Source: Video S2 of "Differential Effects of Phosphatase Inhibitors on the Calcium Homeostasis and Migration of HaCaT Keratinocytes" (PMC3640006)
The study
The authors scratch confluent layers of HaCaT cells, a human keratinocyte line, as a wound-healing model. They measure calcium and cell migration with and without two cell-permeable inhibitors of protein phosphatases 1 and 2A, calyculin A and okadaic acid.

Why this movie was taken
It is the okadaic acid member of a set of three time-lapse films (control, okadaic acid, calyculin A). The culture, on glass, was scratched with a 10 µl pipette tip and kept at 37°C in 5% CO2 on an inverted microscope. The paper uses 50 nM okadaic acid in its other assays; the dose for this film is not stated separately. It is a single transmitted-light field in greyscale, with no fluorescent marker. The label reads 'HaCaT Karc.üveg.isokadansav' (Hungarian: scratch, glass, okadaic acid). Photographs were taken every minute; the printed clock runs from 10:34:55 on 17 March 2011 to 9:05:13 the next day, about 22.5 h, so movie frames are about 3 min apart. No scale bar.

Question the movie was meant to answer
In okadaic acid, what do the cells bordering the scratch do over time, and does the scratched area change?

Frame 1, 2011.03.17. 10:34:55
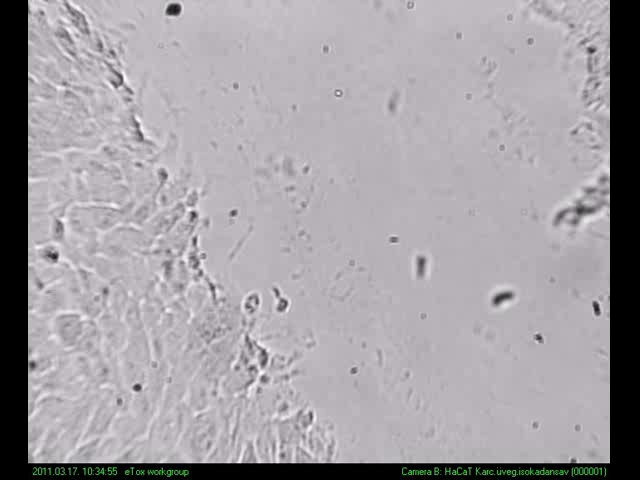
HaCaT keratinocytes grow as a cohesive epithelial sheet, bound to one another by cadherin junctions and desmosomes and to the glass by integrin adhesions. In scratched keratinocyte layers, damaged cells typically set off a calcium rise in their neighbours. Over hours, the border cells push out actin-driven lamellipodia and crawl into the gap, pulling the cells behind them. That crawling needs phosphorylation to be reversible, so that adhesions, actomyosin and junctions can turn over. Okadaic acid blocks PP2A most potently and PP1 at higher doses, so the film asks whether the sheet can still migrate, or even hold together, when dephosphorylation is curbed.

At this point the layer is freshly wounded and the repair response is not yet evident. On one side the sheet is still continuous, its flattened, tightly packed cells outlined by faint refractile borders. Its margin is ragged, with dark, crumpled material and rounded bodies that are probably cells torn or crushed by the tip. The opposite margin just enters the field, where a dense clump is probably peeled-up cells. The glass between holds only scattered fragments and faint residues, perhaps matrix or membrane left behind. No broad lamellipodia are clear along the border, and one frame cannot show any drug effect.

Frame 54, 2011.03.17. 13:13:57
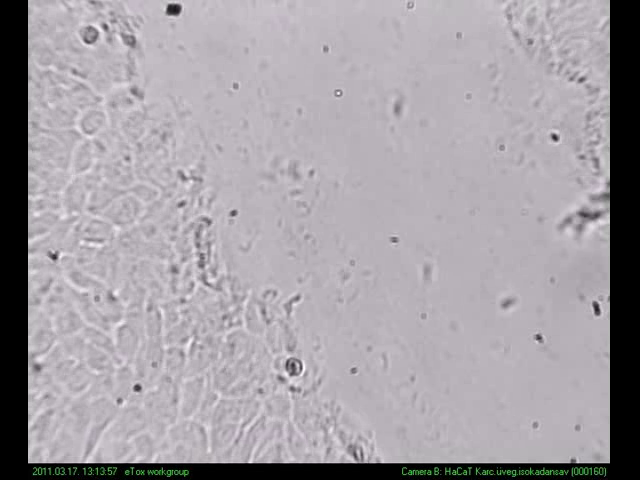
The okadaic acid-treated sheet is still able to migrate: over about 2.6 h its border cells creep onto the bare glass while staying joined to the cells behind. The ragged near margin has filled in and moved forward most clearly along its lower half, where cells now reach fragments that had lain beyond the edge. The opposite sheet also extends further into view, so the gap narrows modestly from both sides. Crumpled material at the edge condenses early into a rounded, probably dying cell, which then shifts slowly outward with the front, as if carried by living cells beneath.

The thin advancing edge suggests actin-driven spreading with adhesion turnover, though individual lamellipodia are not resolved. Behind it, many cells acquire clearer polygonal outlines without obvious gaps opening. That could reflect thicker cells or altered junctional tension, but a focus change could also contribute. Any phosphatase inhibition has therefore not stopped collective movement; whether it changes the speed requires the control film.

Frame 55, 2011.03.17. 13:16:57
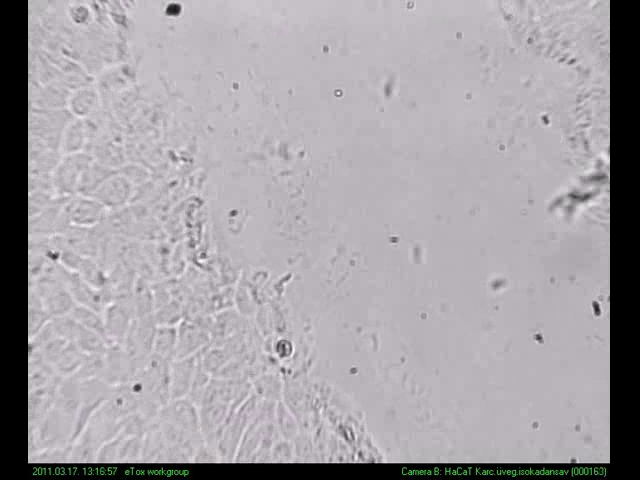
The keratinocyte sheet shows no resolvable migration in these three minutes. Both wound margins, the rounded cell at the near front, the cell outlines behind it and the residues on the glass all shift together by the same amount. This is the dish moving under the camera, since specks that stay put are probably dirt in the optics. Relative to one another, the two margins keep their spacing and the border cells keep their neighbours, so the wound has neither closed nor widened measurably.

That fits a sheet that advances over hours: lamellipodial cycles at the edge can run within minutes, but their net gain would be too small to see here. The junctions hold, with no rounding or detachment among the border cells.

The advance described earlier still counts as migration. Before this jump the residues on the glass had shifted only slightly, in the first minutes of filming, whereas the fronts and the rounded cell moved clearly farther relative to them.

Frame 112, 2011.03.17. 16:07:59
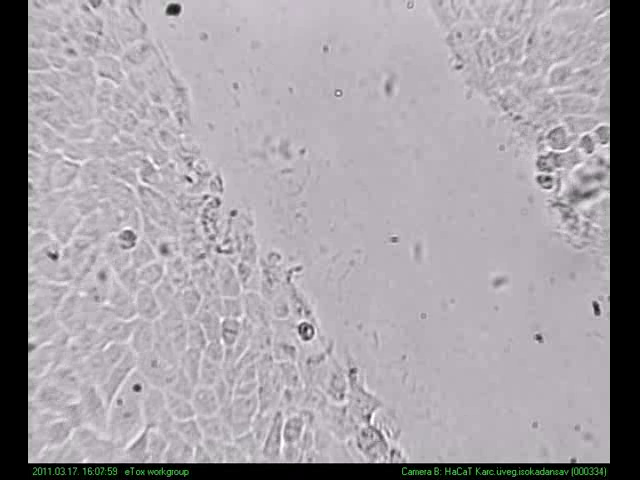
The okadaic acid-treated keratinocytes are closing the wound by collective crawling: both fronts advance relative to residues that hold their place on the glass, and the gap narrows by about a fifth at its top and about a third a little lower. The opposite sheet gains most ground there, spreading around its debris clump. Cells stay joined behind continuous margins, so junctions evidently withstand the traction. The rounded cell at the near front also travels outward past those residues, probably carried by living cells.

Within the near sheet, individual cells change shape without opening holes. One condenses early and stays compact for over two hours while drifting woundward, so it is probably dying. Another shows a bar across its middle by about 14:41, splits into two round bodies by about 15:05 and disappears among flat neighbours by about 15:20. This is almost certainly a division completed at a normal pace, so mitotic exit still works here. A further cell now has a similar bar, probably a metaphase plate. Rounded cells also gather beside the opposite clump, perhaps loosely attached or dying. Scattered round cells also occur in the untreated control film of this set, so these few need not be a drug effect.

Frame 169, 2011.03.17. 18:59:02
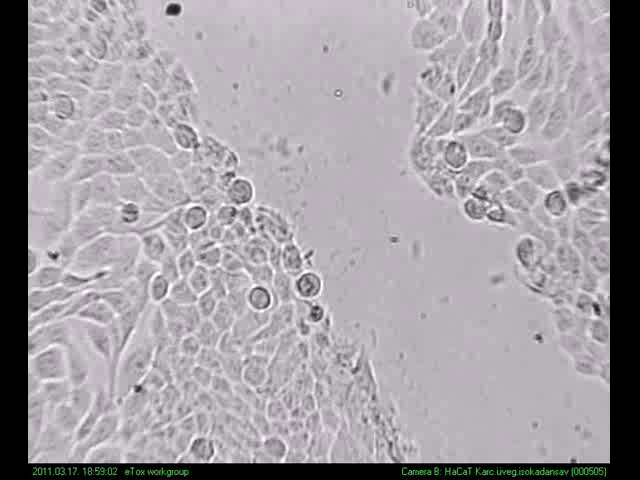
The opposite keratinocyte sheet is now doing most of the closing, streaming steadily into the wound as a blunt lobe with a second bulge beside it and passing its debris clump. Cells behind the lobe elongate toward it yet stay joined, fitting traction transmitted through junctions. Midway along the wound the gap narrows by roughly half, but by only about a fifth at the top. The near front contributes about a fifth of the mid-wound closing.

In the near sheet, small compact cells crowd behind the edge; farther back, cells stretch into long strands around broad smooth areas. Tension is probably uneven, though those areas could be very flat cells or openings.

More cells round up. At least two resolve into pairs of bodies that then flatten among neighbours, probably completed divisions. The cell with the bar behaves differently: the bar turns within the round cell and persists for about two hours, then fades, and no daughters form. The division seen earlier split within about 25 minutes of its bar appearing, so this looks like mitotic arrest. PP1 and PP2A support mitotic exit and adhesion, so okadaic acid could contribute, though one cell cannot show it.

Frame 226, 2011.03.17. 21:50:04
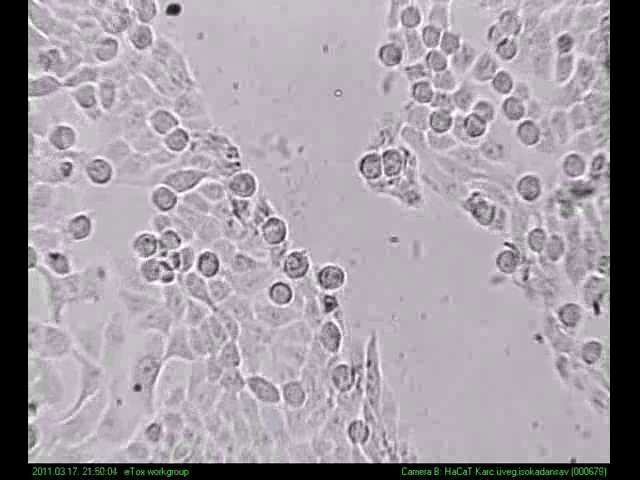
The okadaic acid-treated sheets are shifting from cohesive migration toward widespread cell rounding. Roughly fifteen round cells at 18:59 become about thirty by 20:00 and forty or more now, on both sides and well behind the margins. Several near-front cells stay round throughout these three hours, including the cell that held its bar earlier. That is too long for ordinary divisions, so the sporadic mitoses suggested earlier cannot explain most of this. Excess phosphorylation of myosin, keratins and junction proteins probably makes cells contract and release neighbours; mitotic arrest or early death could contribute. Most round cells remain in place without obvious fragmentation.

Cohesion is loosening: smooth areas widen, bordered by tapered cells with concave edges, so some are now probably true openings, though very flat cells remain possible. Yet migration persists. The opposite lobe carries two round cells forward, its tip trailing stretched cells, and narrows the wound there by a third to two fifths; the near front advances only modestly, and the top closes less. In the untreated control film of this set, at a similar elapsed time, the sheet is still spread and only a few cells are round, so the drug is the likely cause. Okadaic acid also rounds and separates other cultured cells (PMC3721204).

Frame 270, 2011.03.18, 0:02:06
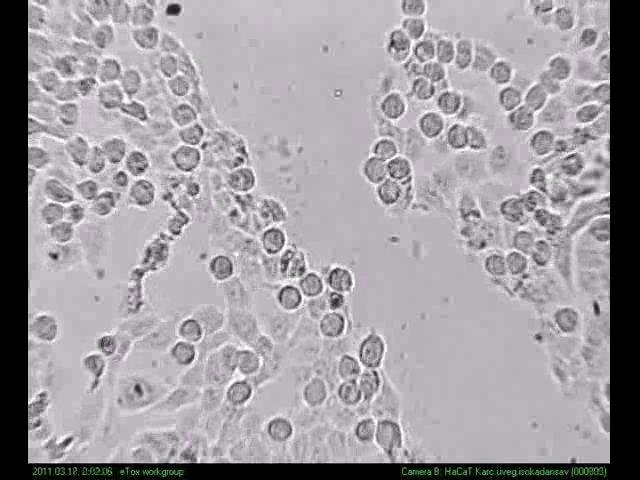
The okadaic acid-treated layer is now coming apart faster than it migrates. Flat, packed cells behind the near front contract into round bodies and the spaces between them widen and merge, so the smooth areas are now more securely openings onto glass. Junctions fail unevenly: in the opposite sheet, round cells still touch in chains around a clearing that holds a few flat cells.

Some rounding now leads to collapse. From about 22:40 single cells along both margins turn granular. A cluster in the near sheet first splits; after about 23:30 some of its cells shrivel into a granular, knobbly strand. This is probably blebbing death, perhaps apoptosis, which okadaic acid induces in other cells after they round (PMC3721204); violent contraction alone is possible.

The pointed cell at the lower near edge withdraws its tip and rounds up, probably losing adhesion. The opposite lobe stalls, and the gap narrows only slightly lower down, suggesting contraction and detachment now outweigh lamellipodial traction.

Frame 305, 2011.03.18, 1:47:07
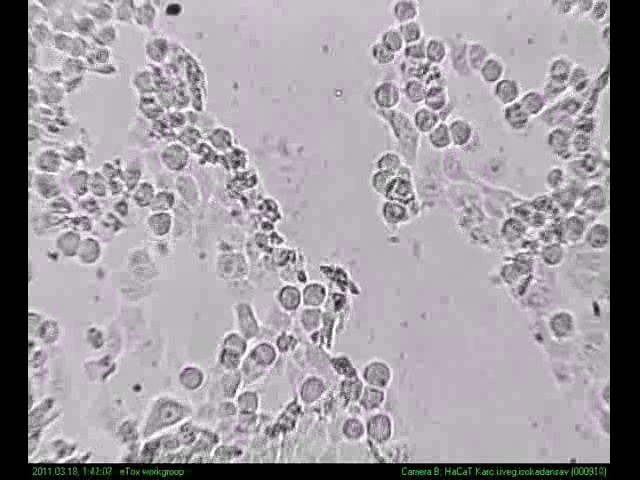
The okadaic acid-treated near sheet is losing its function as an epithelium: over 1.75 h its front contracts from a broad, flat band into a narrow cord of knobbly cells with bare glass widening behind it. The granular strand breaks by about 0:38 and its pieces separate, some apparently drawn into the front and lower sheet. Surviving attachments therefore probably still transmit tension, with hypercontractile actomyosin pulling on failing adhesions. The upper front collapses late, mostly after about 1:29.

Individual cells now more clearly pass from smooth rounding to blebbing or shrivelling. One round cell at the near tip darkens and becomes spiky from about 0:50, which makes death more likely than contraction alone, though apoptosis is unproven.

Timing varies: many cells stay smoothly round, and a few flat cells persist, including in the opposite clearing. The opposite lobe shifts only slightly, mainly along the wound. The scratch therefore closes little more, while the layer behind it empties.

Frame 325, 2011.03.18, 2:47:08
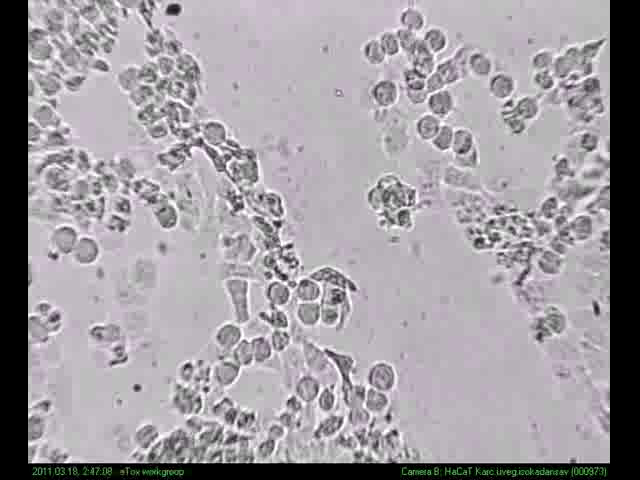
The surviving keratinocytes are now failing individually, and by two routes. The large flat cell in the lower near sheet collapses within about ten minutes into a dark, spiky body that does not respread, skipping any lasting smooth round stage. A round neighbour stays smooth until about 2:28, then breaks into a cluster of small bodies by about 2:38. That resembles apoptotic fragmentation, though without a death marker it remains a probable reading. Rounding therefore need not mean immediate death, and cells probably cross the threshold at different times.

Remaining attachments still carry tension: one near-sheet cell is drawn into a narrow column, and cells around an opening below contract to its rim, leaving it clearer. In the opposite sheet, flat cells linking the lobe to its neighbours retract or thin to pale patches. The lobe compacts into a blebby rosette that is now only thinly connected. The scratch gains no clear closure; the lobe has apparently lost the broad connected sheet needed for collective migration.

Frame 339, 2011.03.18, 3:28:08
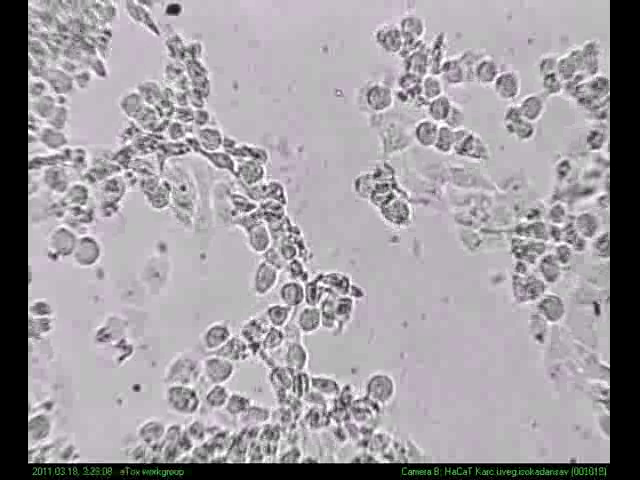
The remaining keratinocyte network is still contracting, pulling cells into cords instead of moving the sheet forward. In the lower near sheet, the narrow column cell tilts, shortens and becomes oval. A dark, branched cell on the wound side of the opening is drawn down into a dark cluster by about 3:13, as neighbours close in on that side of the opening and narrow it. The flat cell that had collapsed into a spiky body stays a compact lump across the opening, with no sign of respreading. With so many bodies collapsing, this is probably actomyosin pulling on surviving adhesions, not healing. Two smooth cells on the rim hold until about 3:17, then turn knobbly within about ten minutes, again a late, abrupt switch that resembles blebbing death.

In the opposite sheet, the granular cluster retracts from the lobe, leaving a thin strand, while flat cells become clearer between them. These very thin cells probably persisted throughout, or have partly respread, though focus could contribute. Some cells thus still hold the glass, but the scratch closes little.

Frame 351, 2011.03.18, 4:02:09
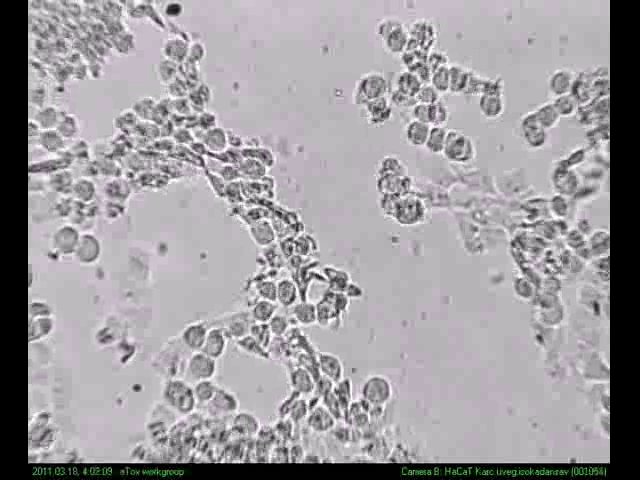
More of the flat cells holding this layer to the glass are now letting go, so the remaining tension compacts the fronts without closing the wound. Below the near front, two flat cells survive at first, then retract into the cord within roughly ten minutes, clearing the opening's upper rim. Lower down, the opening that had narrowed widens again as cells along its woundward side line up into a stretched cord, so that narrowing was a local pull, not repair.

At the opposite lobe, the flat cell between the outlying round cell and the rosette shrinks into a spindle, then a knobbly column. The column bridges both for about 15 minutes before breaking, and the rosette recoils from the outlying cell. This fits hypercontractile actomyosin outlasting failing adhesions and junctions. The flat cells behind it dwindle to pale bands but do not disappear, so any respreading was not sustained. A smooth, round pair in the near sheet barely changes, so rounded cells still do not collapse together.

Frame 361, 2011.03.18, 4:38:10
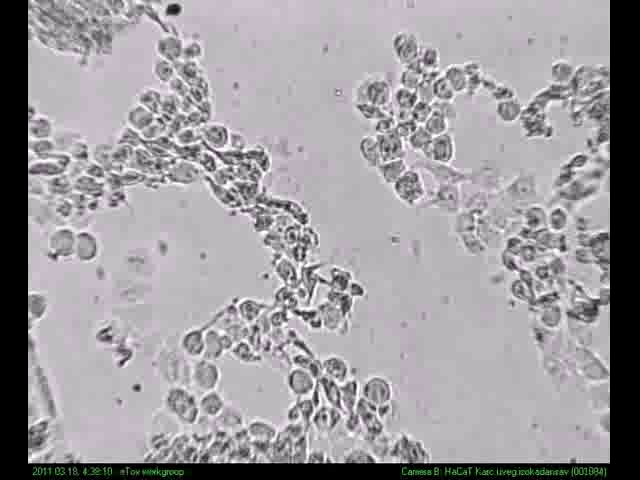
Contraction is now gathering the loosened keratinocytes into clumps along the wound instead of moving them across it. In the opposite sheet, the rosette is drawn toward the short chain of round cells beside it, and by about 4:20 they touch and merge. Surviving contacts and actomyosin probably pull them together; lamellipodial crawling is less likely, since the rosette moves mostly parallel to the scratch. Nearby, a row of smooth cells fuses in outline into a dark column, which turns knobbly at its tip by 4:38, again resembling blebbing.

The near front is weakening: below its projecting tip, round cells shrink into dark bodies and the cord thins to a narrow strand. One rim of the lower opening is pulled into a straight, taut line, and the dense patch farther back retracts. The scratch does not measurably close.

Very flat cells behind the rosette still persist, some with visible nuclei, and the smooth pair in the near sheet also remains intact. Loss of adhesion is therefore still uneven from cell to cell.

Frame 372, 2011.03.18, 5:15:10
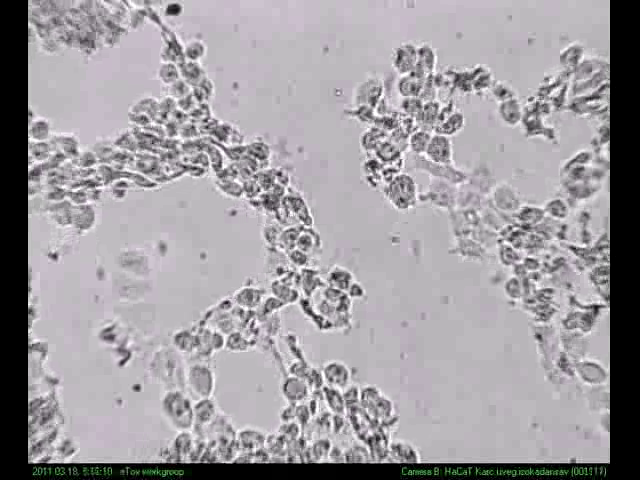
The keratinocytes that had resisted longest are now giving up their hold on the glass, so tension compacts the remnants while the scratch stays open. Among the flat cells behind the opposite rosette, one with a visible nucleus first draws in a jagged edge, then becomes a pale round body. Another, farther down that margin, shortens into an oval. A small hole opens between the rosette and the flat cells, so their contact is failing, though a thin sheet still spans part of the space.

The smooth pair in the near sheet, long unchanged, is pulled up against the cord, mostly after about 5:02. It also looks paler and blurred, perhaps because it is lifting off the glass.

Blebbing or fragmentation spreads through cells already rounded: the chain leaving the rosette condenses into a granular strand by about 5:02, and a large round cell at the lower near front turns knobbly later. Staggered collapse again suggests individual thresholds, though death remains unproven.

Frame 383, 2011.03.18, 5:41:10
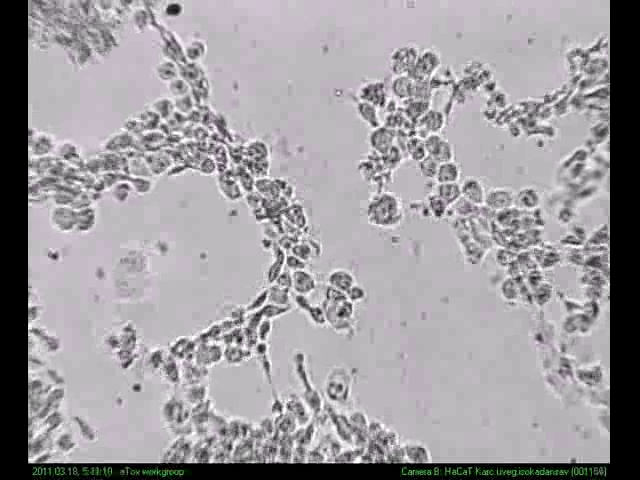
The opposite sheet is losing its last spread area behind the rosette, and what had been a flat bridge is now a chain of rounded cells. The thin cells there hold until about 5:24. They then retract within minutes into a granular body and several round cells, while the pale patch below contracts into a pointed tongue. Such rapid collapse suggests adhesions giving way under sustained actomyosin tension. The earlier small hole becomes a wide opening on the rosette's wound side, and its large terminal cell is left almost detached. Yet rounded cells still join rosette to sheet, so that contact has been remodelled rather than simply lost: cell–cell attachment partly outlasts spreading.

In the near sheet, tension stretches cells below the front into spindles and thins one strand to a thread. The pale oval beside the lower opening shrinks into smaller bodies, probably collapsing. Along the farther edge, a dense patch splits into separate, blurred pieces, perhaps lifting off. The scratch stays open.

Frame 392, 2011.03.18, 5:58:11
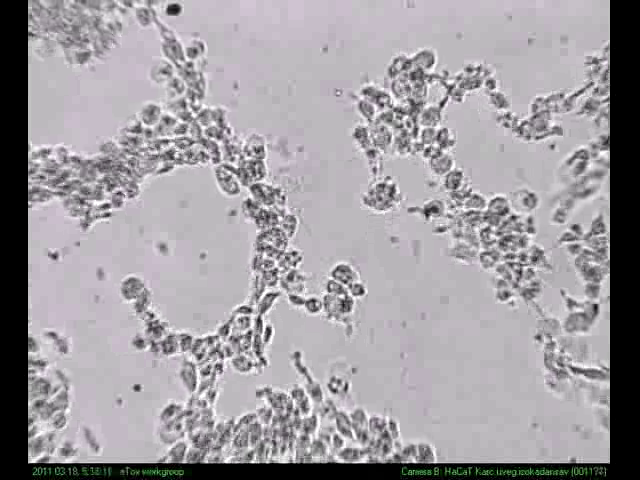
Even the cells spread so thinly that they barely showed are now contracting, and cell-cell attachments determine where they end up. Inside the large opening behind the near front, a pale, flat patch persists at first. It then draws up within a few minutes into a round cell and short column joined to the neighbouring granular cluster, and that cluster becomes linked to the cord. Probably thin cytoplasm or retraction fibres already tethered these pieces, and actomyosin tension reeled them in as adhesions failed. So part of what I called bare glass still held thinly spread cells.

The long-resistant smooth pair finally shrinks against its cord, leaving spiky remnants. The thread below the front disappears late, probably snapping, while the cord's middle pulls slightly back from the wound.

In the opposite sheet, the rosette's large terminal cell, already knobbly, first hangs farther out on a stretched strand and is then drawn back toward the rosette, so that link still bears tension. Thin cells farther down gather into a strand. The scratch stays open.

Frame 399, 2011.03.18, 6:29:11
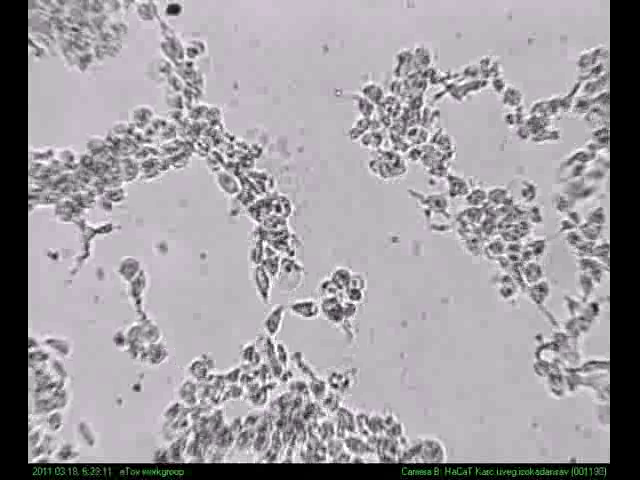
The near sheet's contractile network is now breaking at its weakest links, and each piece recoils toward whatever still anchors it. The chain along the lower rim of the large opening parts first. Its outer end balls up with the granular cluster, while the rest falls back onto the lower sheet and partly fills the smaller opening there, by collapse and not by repair. The cord then carries its tension through a few spindle cells, which thin to a thread and separate only near the end. This sequence suggests that load passes to the remaining junctions until they too fail.

A pale, balloon-like swelling grows beside the cord's lower tip, probably a large bleb or a swelling, dying cell. Behind the near front, a forked strand emerges where little was visible, probably condensed from very thin cytoplasm or retraction fibres.

In the opposite sheet, the rosette reels in its terminal cell completely, so some cell-cell attachments still hold. The scratch stays open.

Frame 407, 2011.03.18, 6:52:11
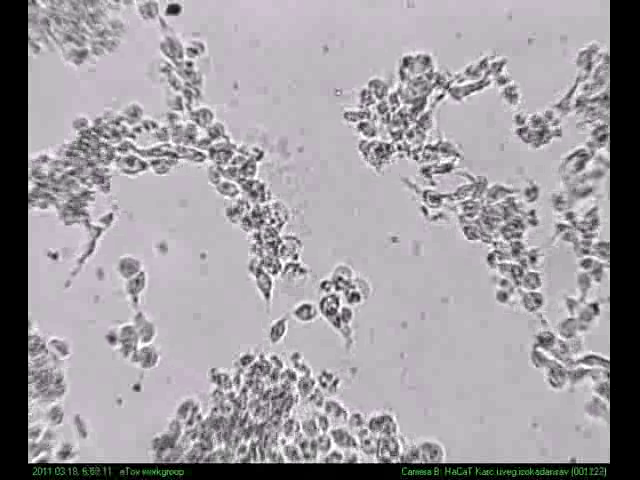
The loosened layer is breaking into separate islands, each balling up around its own surviving junctions. The lower near sheet parts from the last spindle cell within about ten minutes, and its stretched edge cells spring back into a rounded mound, erasing the small opening inside it. That speed fits stored actomyosin tension being released, not cells crawling to repair the hole. The freed spindle shortens beside the small wound-side cluster.

The opposite sheet breaks up in a similar way. A granular group behind the rosette contracts into a compact ball and loses its link toward the rosette, while the cells behind it are stretched into a thin strand that still reaches close to it. A long thread farther down thins and largely disappears. Between the rosette and the cells below it, rounded cells give way to a few curved, stretched strands, so that contact is now failing, though not entirely lost.

Behind the near front, a band splits, leaving elongated cells under load beside shrunken, granular ones. The pale balloon at the cord tip also collapses, consistent with a bleb retracting or rupturing. The scratch stays open.

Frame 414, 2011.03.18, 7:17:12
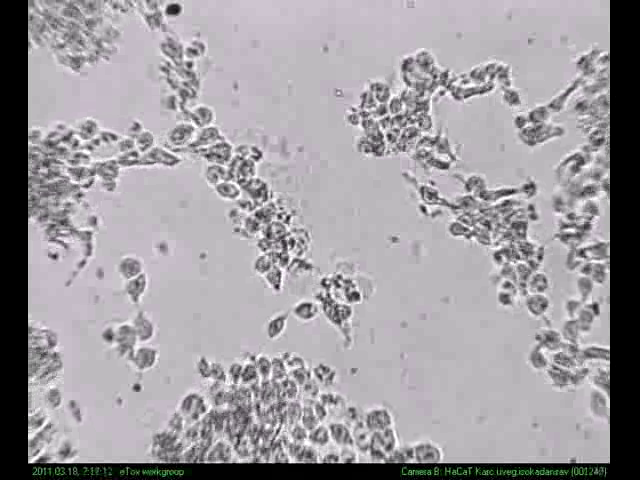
The near sheet's bridge to the wound-edge cord is now giving way, and its two ends are relaxing toward separate anchors. The long cells that had carried this load pull free mostly between about 7:02 and 7:08, leaving a tapered end and at most a fine link. The dense patch behind them shifts away from the wound. It draws the upper end of the forked strand with it while the far tip keeps its place, so that tip is probably still fixed to the glass. The freed strand hardly moves afterwards, consistent with elastic release and not crawling.

In the opposite sheet, a stretched strand below the rosette becomes a round cell beside a straight spindle, further weakening that contact. The compact ball behind the rosette elongates and its rounded cells close up against the strand behind it, so that tether has held while the link toward the rosette stays broken.

The small wound-side cluster loses its smooth outlines and turns granular, resembling blebbing death. The scratch stays open.

